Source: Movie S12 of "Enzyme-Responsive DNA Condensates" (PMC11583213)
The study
The authors build cell-free, membrane-less droplets (condensates) from four-armed DNA nanostars. Each nanostar carries an anchor strand to which nucleic-acid substrates for enzymes can bind. They film how substrates and enzymes act in the condensates.

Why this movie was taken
It belongs to the preparation of condensates loaded with two substrates; no enzyme is described for this step. Condensates had been given two strands that compete for the same anchor: a 25 nt uracil-containing DNA (Atto 488, cyan) and a 40 nt RNA (Atto 647, magenta). A large excess (5 µM) of a third, 40 nt strand, with the same sequence as the anchor's binding site, is then added; it can bind substrate strands free in solution. Panels, left to right, appear to be: bright field, cyan, magenta, both colours merged, and merge with bright field. Epifluorescence, 30 °C; printed clock 0 to 60 min, 61 frames, so about 1 min apart. Scale bar probably 10 µm, as in the paper's figures. The exact moment of addition relative to 0 min is not stated.

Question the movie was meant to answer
How are the two substrate strands distributed in the condensate after the third strand is added, and does this change over time?

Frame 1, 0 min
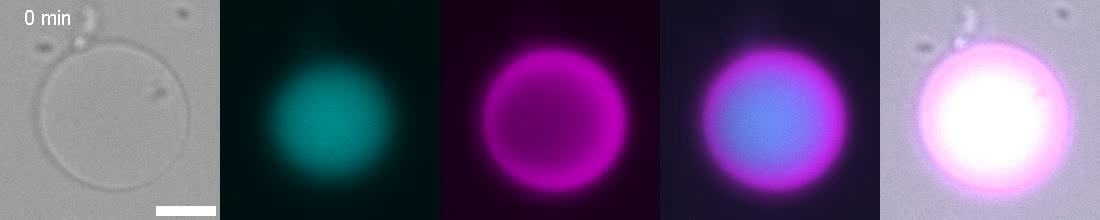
The condensate is a rounded body of four-armed DNA nanostars without any membrane, porous enough for short nucleic acids to diffuse in. In closely related condensates, cholesterol groups at the arm ends cluster and tie the nanostars into a nanoporous framework (PMC9523701); this one is probably built the same way. Nanostar-linked anchors capture strands by hybridization. The uracil DNA and the RNA compete for the same anchors: the shorter DNA probably fills them first, and the 40 nt RNA follows, displacing it through a free toehold as a slower reaction-diffusion front. The paper's loading movie (S11) shows both steps in another condensate.

The third strand, which copies the anchor site, should act as a decoy: it captures unbound substrate before that substrate reaches an anchor, and so should stop the exchange. The test is whether the existing pattern then holds, or whether strands keep exchanging or are drawn out of the condensate.

At 0 min the condensate is already a core and shell. Atto 488 shows the uracil DNA concentrated in the interior and fading short of the bright-field edge, while Atto 647 shows the RNA strongest in a peripheral band, about one and a half times brighter on one side than on the other, as expected if RNA entered from outside, perhaps unevenly, and its advance is incomplete. The RNA signal over the centre need not mean RNA in the core, because epifluorescence also collects light from the shell above and below. The gradual boundary between the two zones may be partly this blur. A single frame cannot show whether the front is still moving.

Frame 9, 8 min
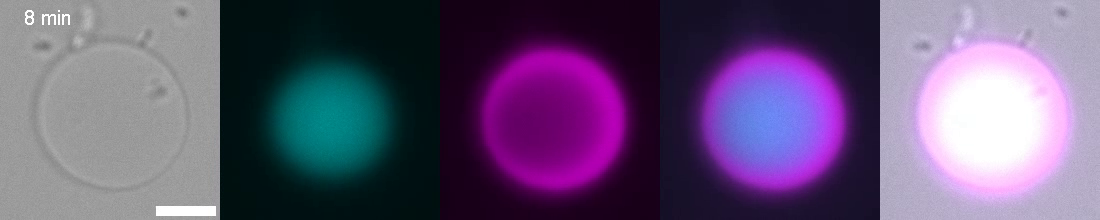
The condensate keeps its core and shell over these 8 minutes, as expected if the exchange front has been stopped. The uracil DNA stays concentrated in the interior, the RNA band stays at the periphery, and the edge of the DNA core, about 8.8 µm from the centre, moves by less than 0.1 µm.

That stillness is informative because the front can move visibly in this time. In the paper's loading movie (S11), apparently filmed before any decoy, the DNA core of another condensate shrank by almost 0.5 µm in 8 minutes once it had reached a similar relative size. With the decoy strand in excess here, little free RNA is probably left to displace DNA from deeper anchors. RNA that had already run out would look the same, and the two condensates are not a matched pair.

Neither substrate is visibly drawn out of the condensate. A fully paired substrate offers the decoy no free toehold, so removing it would need slow spontaneous unpairing.

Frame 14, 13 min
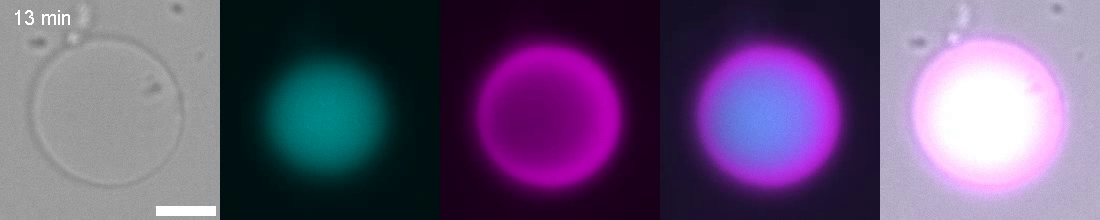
The condensate did not visibly change over these five minutes. The uracil DNA still fills the core, the RNA still marks the peripheral band, and neither the boundary between them nor the droplet's size shifts beyond frame-to-frame variation.

This strengthens the case that both substrates are held on anchors. Unbound strands this short would probably cross a shell of a few micrometres within seconds to minutes and blur the pattern, so by 13 min most of the visible strands are presumably hybridized, moving only as fast as their nanostars. Neither the Atto 488 nor the Atto 647 signal fades noticeably, which argues against substantial extraction by the decoy. The dark surroundings are weaker evidence, because a slow leak would be diluted in the bulk solution. Very slow mixing between core and shell remains possible and would need a longer interval to detect.

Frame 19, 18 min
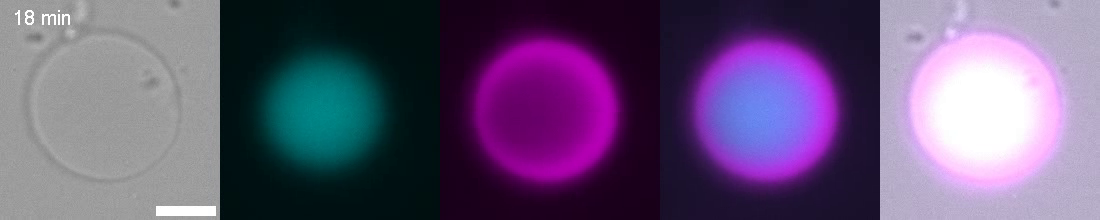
The condensate again holds its pattern: the uracil DNA stays in the core and the RNA in the peripheral shell. The whole condensate and its neighbouring debris shift together by about 1 µm, so this is drift of the sample or stage, not flow or redistribution inside the material. Shell thickness, size and both signals stay the same within frame-to-frame variation.

The longer hold allows a limit on mixing. The DNA boundary has not broadened measurably in 18 min, which leaves anchored strands diffusing at no more than roughly 2 × 10⁻⁴ µm²/s. Free oligonucleotides of 40 nt move at 1–4 µm²/s in a related condensate (PMC9523701), about ten thousand times faster, so the visible strands must be tied to their nanostars. The nanostars themselves hardly move. In liquids of nanostars joined by sticky ends, nanostars diffuse at about 10⁻²–10⁻¹ µm²/s at 28 °C or above (PMC12591143), which would have blurred this boundary over several micrometres. This condensate therefore behaves more like a fixed porous framework than a mixing liquid.

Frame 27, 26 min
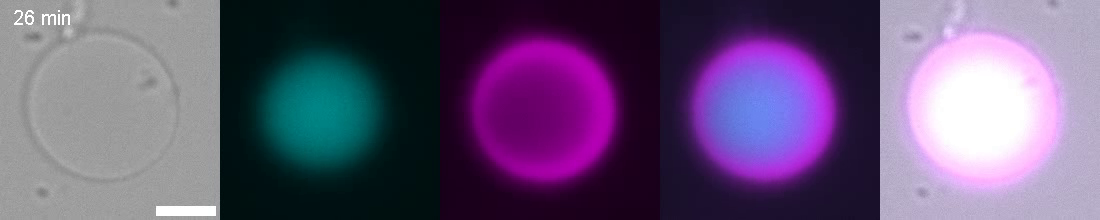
The condensate did not visibly change over these eight minutes: the uracil DNA stays in its core and the RNA in its shell. The transition between them is no more gradual than before, and the RNA band neither moves inward as a front nor loses noticeable signal.

The stable core is informative because its anchors should still be open to attack. A 25 nt DNA on a 40 nt binding site would leave about 15 nt unpaired, probably the toehold that let RNA displace DNA in the shell. If those toeholds are exposed, the lack of further invasion suggests that little free RNA remains, consistent with capture by the decoy, though simple RNA depletion would fit too. RNA already fully paired in the shell would rarely let go and hop to a core anchor. With the nanostars themselves nearly immobile, that leaves the pattern almost no route by which to mix.

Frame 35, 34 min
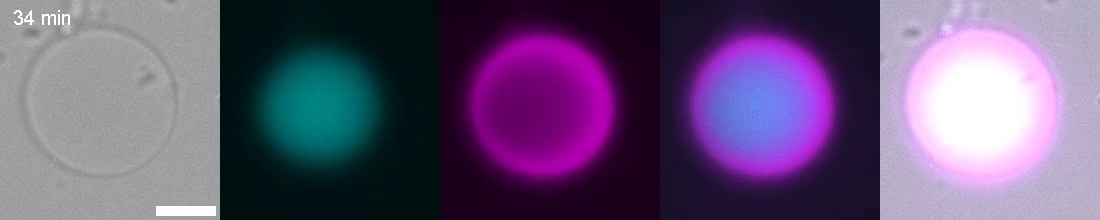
The condensate did not visibly change over these eight minutes: the uracil DNA still fills the core and the RNA still forms the shell, with no inward step of the boundary and no clear loss of either signal. The condensate shifts slightly as a whole, as drift would produce.

With the DNA boundary no wider after 34 min, the upper limit on diffusion of the anchored strands falls to about 10⁻⁴ µm²/s. In a related cholesterol-nanostar condensate, patterns arrested by the same kind of decoy stayed sharp for hours, which its authors took to mean that the nanostars do not diffuse internally at all (PMC9523701). The steady core also suggests that the decoy is not stripping DNA from anchors. A 25-base-pair duplex should rarely open spontaneously at 30 °C, so the pattern is probably kinetically trapped, not at equilibrium: exchange or mixing would be favoured, but the strands have no fast route to it.

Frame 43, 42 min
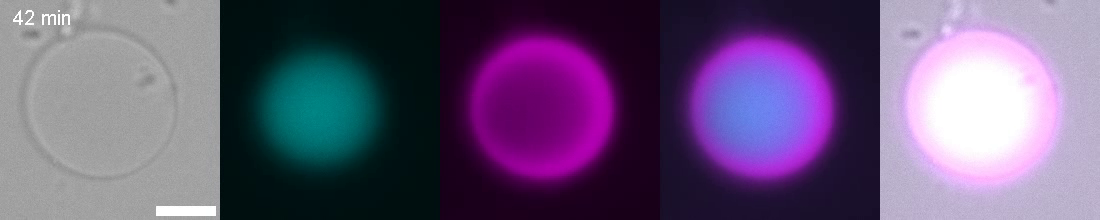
The condensate did not visibly change between 34 and 42 min. The uracil DNA stays in the core and the RNA in the shell, with no directional shift of their boundary, and neither Atto signal noticeably declines. Anchored strands therefore still appear to be held in place, without visible release or renewed exchange.

The steady RNA band also argues against substantial RNase contamination, since cutting the RNA into short pieces should let labelled fragments unpair and escape, though a dye on a fragment that stays paired would hide some cuts. Such loss would be obvious: when the authors add RNase H to a similar core-shell condensate (S13), the remaining RNA signal falls by more than half within 10 minutes while the DNA core keeps its size. This stability probably matters for the design: an enzyme added later would meet two substrates already sorted into separate zones.

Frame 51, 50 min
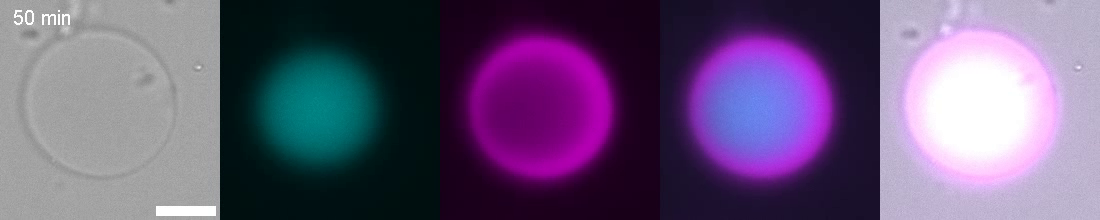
The condensate did not visibly change between 42 and 50 min: the uracil DNA still fills the core, the RNA still forms the shell, and the boundary between them shows no progressive shift.

The long hold now puts a limit on release. Each signal is only about 5% lower than at 0 min, a loss that bleaching or focus could explain, so if display scaling is constant, bound strands leave the condensate at no more than about 2 × 10⁻⁵ per second. That fits the expected chemistry. Strand exchange without a toehold is generally reported at around 1 M⁻¹ s⁻¹ or slower, so 5 µM decoy would pull off only a percent or two of the anchored strands in this time, even if it entered freely. At 10⁵–10⁶ M⁻¹ s⁻¹, typical of open hybridization, the same decoy should capture single-stranded substrate in solution within seconds. This contrast in rates probably lets it stop the exchange while leaving the existing pattern intact.

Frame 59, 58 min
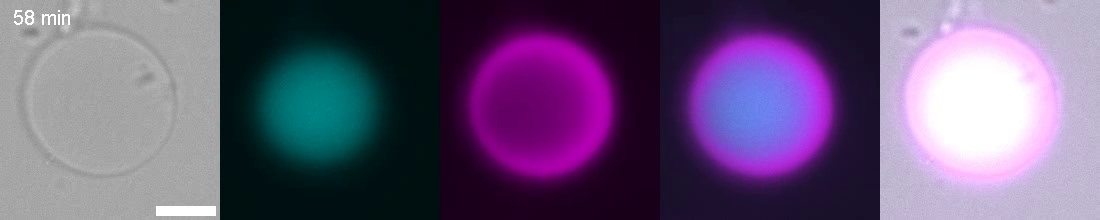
The condensate did not visibly change between 50 and 58 min. The uracil DNA still fills the core and the RNA the peripheral band, with no inward step of their boundary and no noticeable loss of either Atto signal. For this condensate, the answer to the movie's question is that both substrates keep their core-shell distribution for nearly an hour with the decoy strand present: the DNA core's edge has stayed within about 0.1 µm.

The condensate also keeps its round outline and size, so the excess decoy does not visibly disturb the contacts between nanostars. This fits a strand that pairs with substrates and not with the nanostars.

The paper's loading movie (S11) shows what the decoy probably prevents. In that condensate the DNA core shrank by about 1 µm in 30 minutes while the RNA signal rose and about a quarter of the DNA signal disappeared, so displaced DNA probably escaped to the bulk solution, where a decoy could prevent rebinding. The most economical reading here is an arrested exchange front, with anchored strands held by stable hybridization on nearly immobile nanostars. RNA exhaustion in this sample is less likely but not excluded, because the comparison is with a different condensate.

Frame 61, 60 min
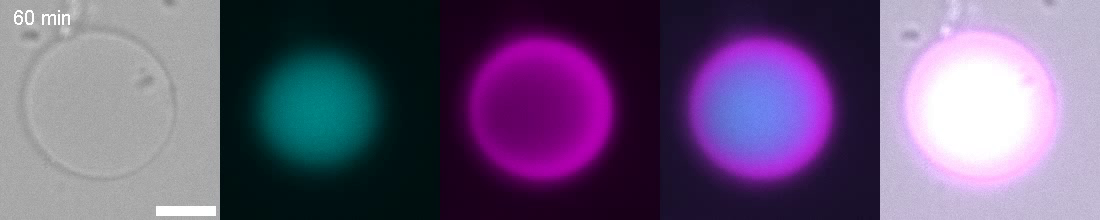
The condensate did not visibly change between 58 and 60 min: the uracil DNA remains in the core and the RNA in the shell, and the whole condensate drifts slightly with its neighbouring debris.

At the end of the movie the core is still roughly concentric with the shell, and the RNA is still brightest on the side where it was brightest at the start. This adds a point about transport: rotation would have carried that brighter side around, and sustained internal circulation would have stretched or folded the boundary. Neither happened within an hour, and the DNA boundary has not widened, which limits diffusion of anchored strands to about 5 × 10⁻⁵ µm²/s. A condensate can therefore hold a chemical pattern without any internal membrane, because hybridization ties small, mobile strands to a nearly static porous framework.

The hold is probably kinetic, but long-lived; in a related condensate, arrested patterns lasted several hours without visible blurring (PMC9523701). The frames show that the pattern persists. The decoy's role in stopping the exchange remains an inference, supported by the moving front in the paper's loading movie but not by a matched decoy-free sample.

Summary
DNA nanostars form a membrane-less, porous condensate in which mobile strands become trapped by pairing with nanostar-linked anchors. The uracil DNA and RNA compete for these anchors. The longer RNA probably displaces DNA through a toehold, invading from the surface as a reaction-diffusion front. At 0 min, this condensate, about 24 µm across if the bar is 10 µm, already has a DNA-rich core and an RNA-rich shell a few micrometres thick. From 0 to 60 min the pattern holds: the edge of the DNA core stays within about 0.1 µm, the boundary does not widen, each signal falls by only about 5%, and the condensate keeps its round shape while drifting with its surroundings. The decoy probably captures unbound substrate, leaving little to drive exchange, while strands already paired with anchors offer it no toehold and rarely let go. Anchored strands can then move only with their nanostars, at no more than about 5 × 10⁻⁵ µm²/s. That is at least a hundred times slower than in sticky-end nanostar liquids (PMC12591143) and fits a nearly static framework, probably held by cholesterol at the arm ends as in a related system (PMC9523701). The pattern is probably kinetically trapped, not at equilibrium.

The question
The substrates are arranged as a uracil-DNA core inside an RNA shell, and this distribution does not visibly change over 60 min in the presence of the decoy. The frames at 0, 13, 34, 50 and 60 min show the same pattern. The movie answers the descriptive question clearly for this one condensate, within the limits of epifluorescence, which blurs the boundary and cannot exclude some RNA in the core. It answers the cause only partly. Formation of the pattern and the moment of addition are not shown. The paper's loading movie (S11), apparently without decoy, shows what a live front looks like: in another condensate the DNA core shrank by about 1 µm between 20 and 50 min as RNA advanced. Against that, the stillness here supports arrest by the decoy, as reported for a stop strand of the same design (PMC9523701), but without a matched decoy-free sample, exhaustion of free RNA is not strictly excluded.

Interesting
1. A dark speck within the condensate outline keeps nearly the same position relative to the condensate at 0, 18, 34 and 60 min, and so does debris touching the rim. The condensate therefore does not rotate; if the speck is embedded, the interior does not circulate either, but if it lies on the glass, it says nothing about flow. Confidence is high in the fixed position, low in its cause. Confocal z-stacks and tracking of added beads would test this.

2. The RNA shell is about one and a half times brighter on one side than on the other, and this unevenness is already there at 0 min and unchanged at 60 min; in S11 the variation was below about 10%. RNA may have entered unevenly because of local supply, debris on the rim or contact with glass, but focus or tilt could also explain it. Confidence is high in the persistence, low in the cause. Confocal radial profiles across many condensates during RNA loading would test this.

3. RNA signal persists over the core, at a steady 0.6 of the shell's peak. It could be shell light from above and below, or sparse RNA on core anchors, meaning a graded front with mixed occupancy. Blur surely contributes; mixed occupancy is uncertain. Confocal sections with calibrated signals, or FRET between dyes on anchor and RNA, would separate these.

